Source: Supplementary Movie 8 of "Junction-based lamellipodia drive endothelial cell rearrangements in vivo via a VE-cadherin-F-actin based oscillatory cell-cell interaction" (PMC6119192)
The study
The authors film junctions between endothelial cells while blood vessels form and connect in zebrafish embryos. They follow junction proteins and F-actin, and use drugs and a VE-cadherin mutant to test what junction behaviour depends on.

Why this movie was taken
It is the vehicle control (1% DMSO) for a drug experiment with Latrunculin B (blocks F-actin polymerization) and NSC23766 (a Rac1 inhibitor). Treatment began 1 h before mounting and continued during imaging. The embryo, about 32 h post fertilization, expresses VE-cadherin fused to the fluorescent protein Venus, marking VE-cadherin at endothelial cell-cell junctions. The view is a junction in the dorsal longitudinal anastomotic vessel (DLAV), where neighbouring sprouts join. Single panel, confocal, apparently in inverted contrast (darker = more VE-cadherin). One stack per 60 s; the printed clock runs from 00:00 to 12:00 (min:s). No scale bar is visible in the frames supplied; the orientation of the vessel is not stated.

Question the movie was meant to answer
How do the shape, position and VE-cadherin distribution of the junction behave over minutes in the control condition, for comparison with the drug-treated embryos?

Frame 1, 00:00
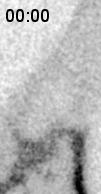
Where neighbouring sprouts meet in the DLAV, endothelial cells form a new contact that normally grows from a spot into a ring and then lengthens as the cells slide over each other to build a continuous, eventually multicellular tube. VE-cadherin holds the membranes together by binding its counterpart on the opposing cell, and its tail connects through catenins to F-actin. In other endothelia, Rac1-driven actin polymerization pushes thin lamellipodia out at such contacts. The drug experiment asks whether junction movement needs that activity; this DMSO embryo shows the unblocked baseline.

At the start, the cells hold an arched junction whose VE-cadherin is distributed very unevenly. One arm is a dense, narrow line, as expected of a compact, mature contact. The other arm widens into a paler, speckled patch, and a thin, patchy band joins the two across the end of the arch. The broad patch probably means that the membranes overlap there over an area, as in a junction being remodelled or extended, although a junction lying face-on to the microscope would look similar. Faint signal beyond the arch suggests cell body or vessel without a concentrated junction, so there is room ahead for the contact to advance. A single frame cannot tell whether it is moving.

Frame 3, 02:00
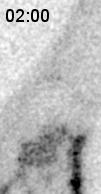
The cells briefly show a faint boundary far ahead of the contact while the contact itself holds its place. At 01:00 a thin VE-cadherin arc spans the vessel well in front of the arch, enclosing a paler area, and by 02:00 only a fragment near its apex remains. It may be the edge of a thin exploratory protrusion that failed to stabilize, or a cell border passing through focus; without an actin or membrane marker the two cannot be separated. The arch makes no clear advance.

The cells redistribute VE-cadherin along the contact. The patch persists through all three time points, although its fine speckles cannot be followed from minute to minute, and it now continues into a broader, diffuse zone where the thin band was. In cultured endothelium, lamellipodia overlapping a neighbour form similar diffuse VE-cadherin plaques (PMC7815704), so overlap has probably widened here, though tilt could look alike. The link to the dense arm has become faint, and the arm resolves into clusters that do keep their places, as expected of adhesive foci anchored to actin. The stretch trailing from the patch loses about a third of its signal, through local disassembly, VE-cadherin movement or a focus shift.

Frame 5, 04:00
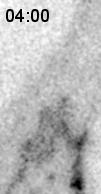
The cells are now extending the contact forward. The diffuse VE-cadherin zone at the end of the arch domes outward by 03:00, then pushes further in the next minute into the paler area ahead, where the faint arc had been farther out still. The patch's rear edge stays roughly where it was, so the sheet gains about a quarter in area by moving its front and not by shifting as a whole. This looks like a flat, lamellipodium-like protrusion carrying VE-cadherin in a thin sheet, probably driven by branched actin, though actin is not labelled and a change in tilt could contribute.

The dense arm is reorganizing too. It re-establishes its link to the protruding zone by 03:00; its middle foci then fade, leaving a thinner line between a strong basal cluster and a forked end, one branch of which joins the zone. VE-cadherin may be moving from the old line into the new contact, but turnover or focus could also thin it. The stretch trailing from the patch becomes a thin, beaded line and does not regain its earlier strength, so part of its VE-cadherin has left or moved out of focus while the contact there stays continuous.

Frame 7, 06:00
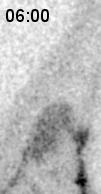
The cells hold the new contact and do not extend it further: the front stops advancing after 04:00, and its tip even sits slightly farther back. VE-cadherin is denser in the sheet at 05:00, when the front is drawn into a narrow point, and is nearly back to its former density when the front rounds into a smooth dome at 06:00. Over these two minutes the sheet loses roughly a tenth of its area, while patch and protruding zone become one continuous sheet. That would fit a protrusion that retracts a little and briefly concentrates its VE-cadherin, as junctional lamellipodia do in cultured endothelium (PMC7815704), although a small change in tilt could also smooth the outline.

In the dense arm, the forked end gathers into a broad cluster at 05:00 and the basal cluster remains strong. The line between them stays thin and shows a weak gap at 06:00, so VE-cadherin is concentrating at the two ends or being lost from the middle. The movie cannot tell whether any of it went to the new contact. The link from the upper cluster to the sheet stays faint. The trailing stretch breaks up near the sheet at 05:00 and is a thin line again at 06:00, so that gap is brief.

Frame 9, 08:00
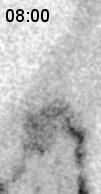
The cells have begun widening the contact again while part of it condenses into a line. By 07:00 the VE-cadherin sheet spreads sideways, away from the dense arm, and briefly forms a small tip. At 08:00 the tip is gone and the front is little farther forward than at 06:00, so this is mostly lateral widening. VE-cadherin is now less even within the sheet, with a denser band at the front, a paler middle and foci at the rear. The cells may be gathering adhesions at the new edge, leaving a thinner overlap behind it, although tilt could contribute.

The upper cluster of the dense arm extends toward the sheet at 07:00 and becomes an oblique line by 08:00, so the previously faint link is consolidating, probably through cadherin clustering on actin. The basal cluster moves away from it and weakens by 08:00, while the sheet's rear edge creeps slightly the other way; this argues against whole-sample drift and suggests local stretching or turnover of foci. The trailing stretch stays a thin line, more diffuse near the sheet, with no clear further loss.

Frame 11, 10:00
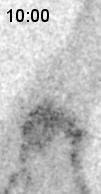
The cells join the overlap sheet to the dense arm more broadly, but the front makes no net advance. By 09:00 the oblique line has shortened into a compact cluster at the shoulder of the arm, so the link I called consolidating at 08:00 did not last as a line. A minute later, a wide, speckled VE-cadherin band bridges that cluster and the sheet. A small tip at 09:00 flattens into a rounded front by 10:00, the second brief tip since 07:00. This fits repeated short protrusions that add or rearrange overlap without always gaining ground, probably driven by actin, though tilt could alter the outline.

The front of the sheet remains denser than its rear, supporting adhesion gathering near the edge. Meanwhile the arm loses roughly a third of its VE-cadherin signal in two minutes, most steeply at its base, while the sheet keeps its own. That selective loss is more than bleaching would explain and points to redistribution or turnover, unless the base is leaving the focal volume. The trailing stretch is thin and beaded and from 09:00 appears to split in two, a faint second branch running on its inner side, perhaps as the edges of the two cells separate locally.

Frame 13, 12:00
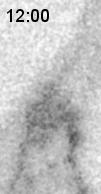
The cells resume forward extension of the contact, with the clearest advance since 03:00-04:00. The rounded front sharpens into a peak by 11:00, and its tip then pushes farther along the vessel by 12:00. The sheet's rear edge follows by about half as much, so the overlap lengthens while also moving forward. Its outer flank and the dense arm both draw slightly inward, which drift alone would not produce. This tip persists for two frames, unlike the brief ones at 07:00 and 09:00, fitting a larger protrusion, probably driven by Rac1 and branched actin.

VE-cadherin is pale at the new tip and rises toward a denser speckled row behind it, so the edge enrichment I noted at 08:00-10:00 was temporary. The whole sheet is also paler than a minute before; membrane may advance before cadherin clusters there, although defocus could pale the sheet too. In the dense arm the shoulder cluster stretches into a short upper segment, but the signal does not recover and the base stays faint. The trailing stretch persists as a weak, branched line. In this control, the junction thus alternates pauses with extension and keeps its older contacts, though with much less VE-cadherin in them.

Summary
VE-cadherin binds between opposing endothelial cells and connects through catenins to F-actin, so cells can remodel a contact while staying attached. In the DLAV such remodelling helps sprouts join into a continuous vessel. This junction begins as an arch, with a compact line on one arm and a speckled patch, probably overlapping membranes, on the other. At 01:00 a faint VE-cadherin arc appears far ahead of it and is mostly gone by 02:00. The cells extend a diffuse VE-cadherin zone along the vessel by 03:00-04:00. The front then holds, the sheet shrinks slightly, and patch and zone merge into a smooth sheet by 06:00. From 07:00 to 10:00 the sheet widens, makes brief tips and joins the dense arm through a broad band, with little net advance. A second extension follows by 12:00, pale at its tip with denser VE-cadherin behind. Over the whole movie the sheet's rear edge also moves forward, a little under half as far as the front, and the sheet ends about half again as large. The dense arm loses roughly two thirds of its signal, mostly after 07:00, but remains visible.

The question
In the control, the junction changes shape every minute and its front moves forward in steps: clear advances at 03:00-04:00 and 10:00-12:00, separated by a plateau with a small retreat and little net gain. VE-cadherin alternates between diffuse sheet, foci and line, while the contact remains connected to older arms. The vessel outline beside it does not move forward, so drift does not explain the advance. In the study's matching Latrunculin B and NSC23766 movies the front shows no net advance over the same 12 minutes, which fits a need for actin and Rac1, but each is one junction. This movie answers the descriptive question clearly for its junction and only partly as a baseline: it is one contact, without scale or vessel orientation, and tilt or focus could alter the sheet's outline. Alone it cannot show that actin or Rac1 drives the motion.

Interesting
1. The sheet's rear edge follows its front, by less. Cells might ratchet: protrude, attach at the new edge, then pull the older edge forward. Confidence is moderate for the pattern, low for the mechanism. Tracking both edges with an F-actin reporter and myosin inhibition would test this.

2. VE-cadherin is pale at the 12:00 tip but denser in a row behind, whereas the front was enriched at 08:00-10:00. Membrane may advance first and cadherin cluster later; the faint arc at 01:00 may likewise have been a protrusion edge that never stabilized. Confidence is low for the order, because the whole sheet is paler at 12:00 and defocus could contribute. Faster imaging with membrane and actin markers would establish the sequence.

3. The dense arm fades steadily while the sheet grows and its mean density falls far less. Bleaching alone should dim both alike, so the arm may be passing VE-cadherin to the sheet, losing it by turnover, or tilting out of the imaged volume. Confidence is moderate for the selective loss and low for its cause. Photoconverting VE-cadherin in the arm would show where it goes; laser cuts would test tension.

